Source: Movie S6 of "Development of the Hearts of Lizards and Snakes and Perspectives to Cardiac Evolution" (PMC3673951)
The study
The authors describe how the heart chambers grow and change shape in embryos of the corn snake (Pantherophis guttatus) and of several lizards, mainly with 3D reconstructions from stained sections, and compare them with other vertebrates. They also filmed beating corn snake hearts at 10 and 20 days after egg laying.

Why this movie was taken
It is one of three views (right, ventral, left) of the beating heart at 20 days after egg laying, of about 60 days of incubation; this is the left view. The recordings focus on the systemic inflow to the heart and on chamber contractions. It is a single colour view with no marker described; no experimental treatment is described. Labels on the opening frame mark the sinus venosus (the systemic venous inflow, upstream of the right atrium), left atrium, ventricle and mot (myocardial outflow tract); they are absent from the last frame. Frame interval, playback speed, temperature during filming and scale are not given.

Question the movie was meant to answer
Which of the labelled parts of the heart change in size or colour during each beat, and how are these changes timed relative to one another?

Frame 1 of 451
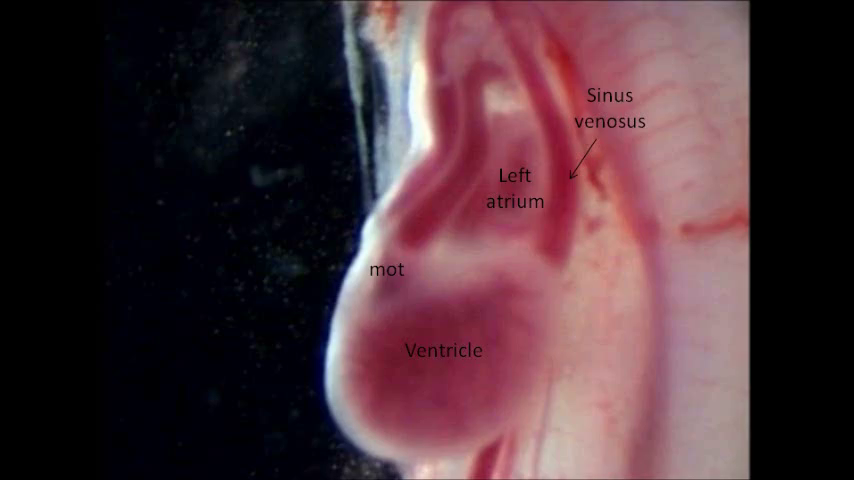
This is the heart of a corn snake embryo about a third of the way through incubation, seen from its left side, with haemoglobin in the blood providing the natural contrast. Systemic venous blood collects in the sinus venosus and passes to the right atrium, which is hidden here. The left atrium receives pulmonary return, and possibly blood from the right atrium too, because the corn snake's atrial septum is perforated at this age (PMC9285691). Both atria fill the single, spongy ventricle, which ejects through the myocardial outflow tract into the arteries. In lizards and pythons the beat starts at the junction of sinus and atrium, and a delay there lets the sinus venosus contract before the atrium (PMC5532247); a second delay at the atrioventricular canal gives the ventricle time to fill. The movie asks whether each part contracts visibly, and in what order; blood leaving a chamber should make it paler as well as smaller.

At this moment the ventricle holds most of its blood: it is broad and rounded, with a dark interior inside a paler rim. Its dorsal base is already pale, so it may be starting to contract. A small patch of blood also tints the ventricle's ventral base, beneath the outflow tract, and the arteries beyond hold blood. The left atrium is paler than the ventricle, possibly because it has already emptied, although its thin blood layer could look similar. The sinus venosus is dark with blood, consistent with filling before its next contraction.

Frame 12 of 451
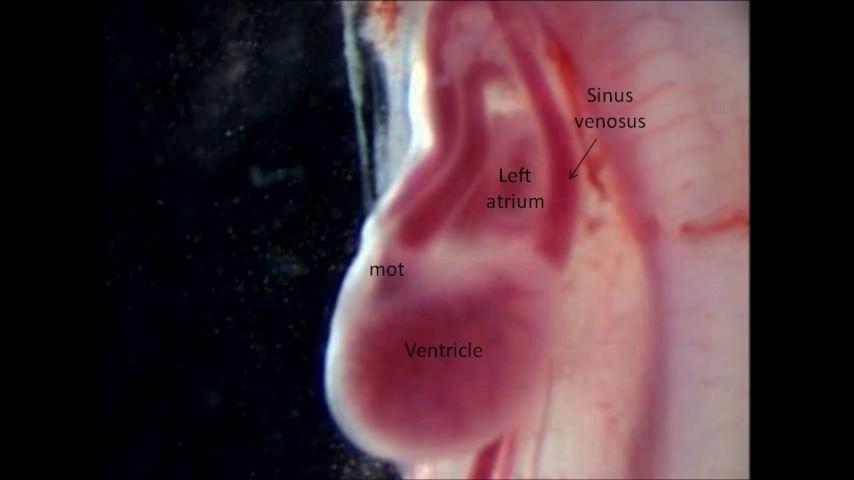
No part of the heart visibly changes over these frames. The ventricle keeps the same outline and dark, blood-filled interior, the left atrium stays equally pale, and neither the sinus venosus nor the outflow tract narrows or changes its blood content.

A quiet interval in the beat could look like this, but a living heart would usually still show some slow filling or drift of blood. Because the whole scene, including the loose particles outside the embryo, stays fixed while the labels are displayed, this is probably a still held for orientation. The stillness therefore should not be read as a diastolic pause or used to estimate heart rate. It gives only a reference state, with a largely filled ventricle, blood at its ventral base and a rather pale left atrium, against which later contractions can be judged. The order of contraction remains untested.

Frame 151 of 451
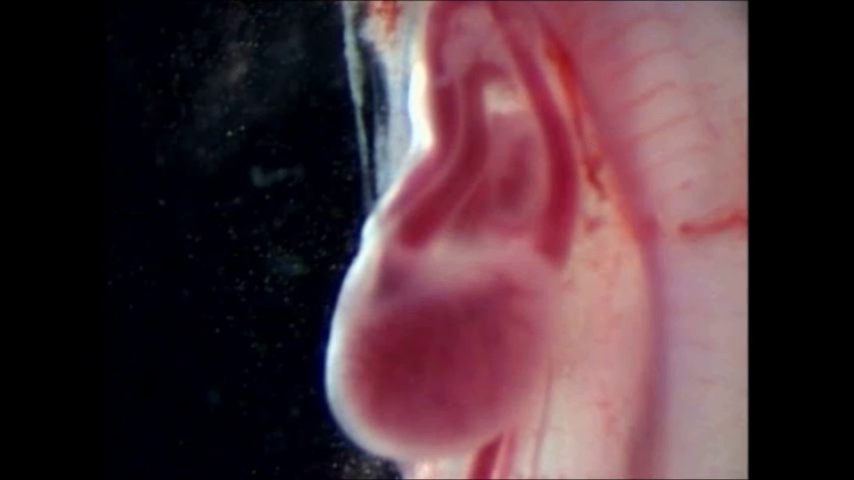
The heart is only now released from the held still, so this frame shows the opening state again and no part of it has yet moved appreciably. A dark core is now visible in the left atrium, but it was hidden by the label: the atrial wall and blood around the lettering are unchanged. The atrium has therefore not filled over this interval.

The uncovered core does show that the left atrium is not empty. It holds a central pool of blood inside a paler rim, which is probably the start of its refilling after an earlier contraction. The ventricle keeps its broad, rounded outline and dark interior, but its dorsal base is pale, which fits the first part of ejection better than a resting, full ventricle. Blood still tints the ventral base beside the outflow tract, and the sinus venosus has not narrowed or paled.

No beat has been shown yet, so the order of contraction is still open.

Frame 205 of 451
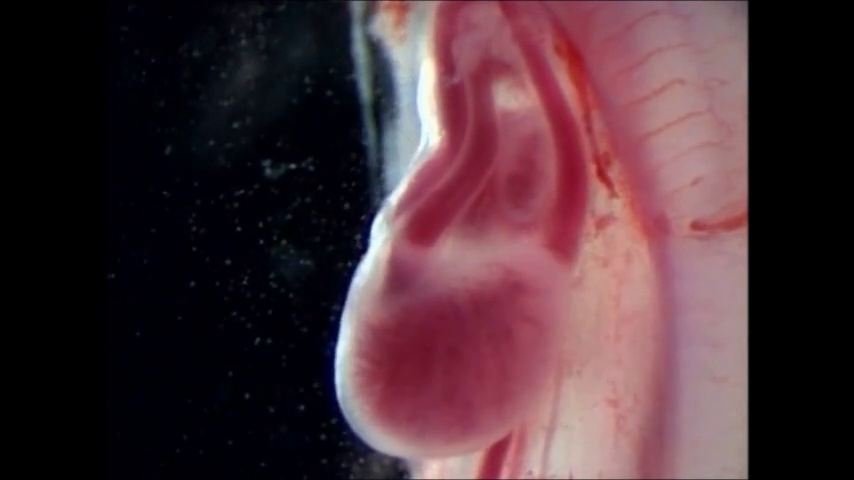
The sinus venosus, left atrium and ventricle empty one after another, giving the first evidence of a coordinated beat. The ventricle pales strongly as its myocardium expels haemoglobin-rich blood, and is palest near frame 171, while the left atrium steadily darkens. The sinus venosus has been swelling too; at about frame 178 it abruptly narrows by more than a third along its visible length. So fast a change after slow swelling is probably its own contraction, pushing blood toward the right atrium. About ten frames later the left atrium blanches. Blood has already begun to reappear in the ventricle as streaks, probably filling the spaces between trabeculae; as the atrium empties, the ventricle darkens sharply to its maximum near frame 200, with a blood-filled bulge at its dorsal base. Atrial contraction therefore completes ventricular filling.

The ventricle changes colour far more than outline, probably because its spongy wall squeezes out blood internally. Its dorsal base has paled again by the end while the rest stays dark, so the next ejection is starting, and the left atrium has begun to refill. The blood patch beside the outflow tract pales and refills with the ventricle, so no separate contraction of the outflow tract can be made out. All this fits within a single beat.

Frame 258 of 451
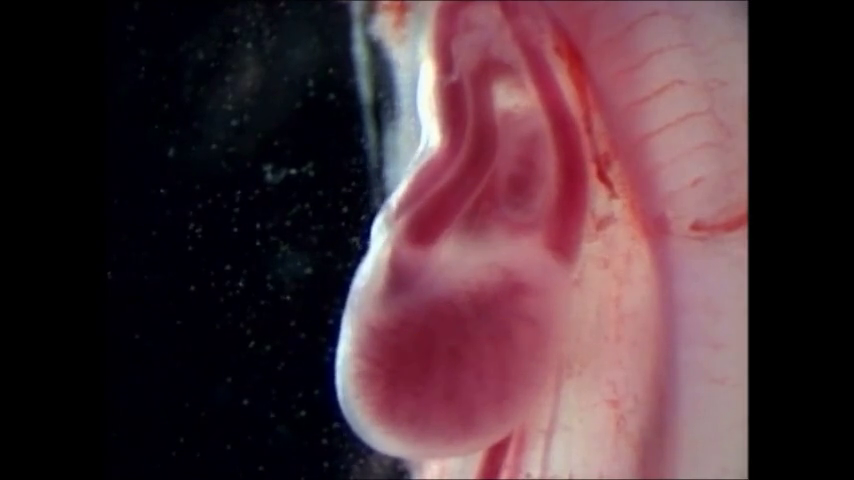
The heart repeats the same ordered cycle and returns to almost the state in which this interval began, one beat later, so its pumping appears stable. That start state is early ventricular contraction: the dorsal base is already pale, and the rest of the ventricle then pales, the ventral side about five frames after the dorsal base. Activation may spread from the atrioventricular canal; in mapped lizard, frog and fish hearts the ventricle is activated from its base, the dorsal base probably before the ventral (PMC3439475). This would squeeze blood ventrally toward the outflow tract.

While the ventricle is pale, the left atrium darkens steadily, storing venous return. It is darkest as blood streaks re-enter the trabecular spaces, then pales from about frame 241 as the ventricle becomes darkest and its dorsal base fills. This again supports atrial contraction topping up the ventricle.

The sinus venosus contracts again near frame 232, narrowing abruptly by more than a third soon after the ventricle starts to refill and nearly ten frames before the atrium pales. The blood patch beside the outflow tract pales together with the ventral ventricle, so the outflow tract's own contraction stays unresolved.

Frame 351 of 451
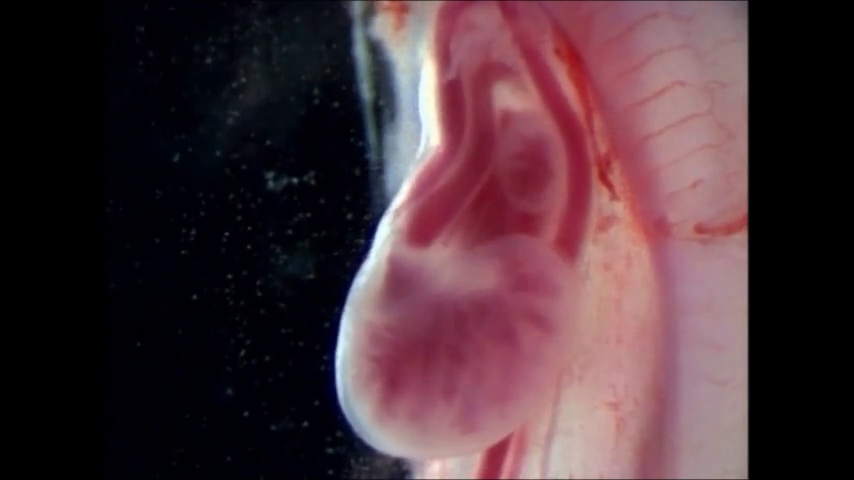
The heart is still beating in the same order, less than two beats after the previous view, and the left atrium is now emptying into a ventricle that is only partly refilled. Blood streaks lie between the trabeculae of a ventricle that was nearly blanched. Most of what has entered so far came in before the atrium began to pale, a few frames ago. In the preceding beat, however, this early filling gave only about a third of the ventricle's darkening, and the rest came during atrial emptying. The left atrium's core has now shrunk and its margin paled, while blood between the core and the arteries is still dark.

The sinus venosus gives clear timing: it swells and darkens through ventricular ejection, then abruptly narrows by more than a third, near frames 286 and 340, roughly eight to ten frames before the atrium starts to pale. Simultaneous narrowing along its visible length after slow swelling fits active contraction better than passive recoil.

The ventricular base also moves, bulging cranially during filling and drawing toward the apex during ejection. This probably enlarges the space for the atria and helps draw venous blood in. The blood patch beside the outflow tract has refilled with the ventricle and shows no pulse of its own.

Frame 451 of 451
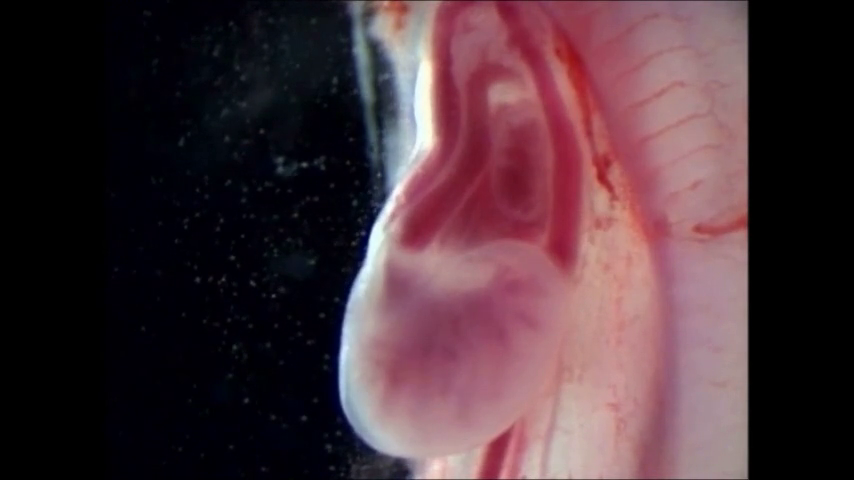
The heart is caught between two contractions: the sinus venosus has just contracted, narrowing abruptly about four frames ago, while the left atrium is still dark and elongated with stored blood and has not begun to pale. The ventricle has finished ejecting and is in early filling, with blood streaks returning to its pale trabecular interior. This is slightly earlier in the beat than frame 351, where the ventricle was fuller and the atrium had begun to pale.

Over the last beat, the ventricle refills modestly at first, then darkens sharply through to its dorsal base as the left atrium blanches. About two thirds of its darkening comes after the atrium starts to pale, so atrial contraction supplies much of the filling, although the right atrium is hidden. The ventricle then pales from its dorsal base, its base drawing toward the apex, while the atrium refills.

The sinus venosus also narrowed near frame 394, again several frames before the atrium paled. Its contraction has come first in every beat shown, which firmly supports a sinus–atrium–ventricle sequence. The outflow tract's own contraction remains unresolved.

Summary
The snake embryo's heart moves blood in series: the sinus venosus and left atrium store venous return while the ventricle ejects, then the sinus contracts, the atrium contracts and the ventricle fills. Haemoglobin shows where the blood goes. The still lasts to frame 150, giving no physiology. The ventricle is then darkest near frames 200, 254, 308, 361 and 415, so the rhythm is steady at about 54 frames of the file per beat; about one frame in six repeats the one before.

At frame 205 the ventricle is starting to eject, its dorsal base already pale, and the left atrium is relatively pale. At frame 451, after ejection, the sinus venosus has just narrowed and the atrium is dark and elongated above a pale ventricle. At frame 351, slightly later in the beat, blood streaks the trabecular spaces and the atrial core has shrunk. In each beat about a third of the ventricle's darkening comes before the atrium pales and about two thirds after, suggesting substantial atrial filling. Real heart rate is unknown.

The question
Largely answered. The sinus venosus swells during ventricular ejection and then narrows abruptly by more than a third (near frames 178, 232, 286, 340, 394 and 447). The left atrium starts to pale about eight to ten frames later (near 188, 241, 295, 348 and 402), and the ventricle is darkest about 13 frames after that, then pales from its dorsal base. The order sinus–atrium–ventricle holds in every full beat, with two delays of similar size. This agrees with electrical mapping of lizards and pythons, where sinuatrial and atrioventricular delays are alike and the sinus contracts as a chamber (PMC5532247). The ventricle's outline changes less than its colour: its ventral wall moves outward during filling and inward during ejection, and its base moves cranially and back. Blood beside the outflow tract darkens and pales with the ventricle, but the tract's own contraction is not resolved.

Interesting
1. The ventricle's dorsal base pales about five frames before its ventral side. Activation may spread from the atrioventricular canal, without a fast apex-first pathway, as in mapped lizard, frog and fish ventricles (PMC3439475). Confidence is moderate, since wall thickness or movement of the base could create the same pattern. Optical mapping of voltage or calcium would separate them.

2. A blood-filled area between the left atrium's rounded core and the arteries is still dark at frame 351, although the core has shrunk; it is paler at frame 205. In each beat it peaks and pales about three frames after the core. It could be part of the right atrium, or the part of the left atrium nearest the atrioventricular canal, receiving blood from the core. Confidence is low. Simultaneous two-sided filming or high-speed optical coherence tomography would show which.

3. The blood patch at the ventricle's ventral base, beside the outflow tract, reaches half its darkness about six frames before the rest of the ventricle, before the left atrium empties, yet pales with the ventral ventricle. This part of the cavity may relax and fill early, or a little blood may fall back from the outflow tract. Confidence is low, as movement of the base could contribute. Doppler flow measurement with calcium imaging would test it.

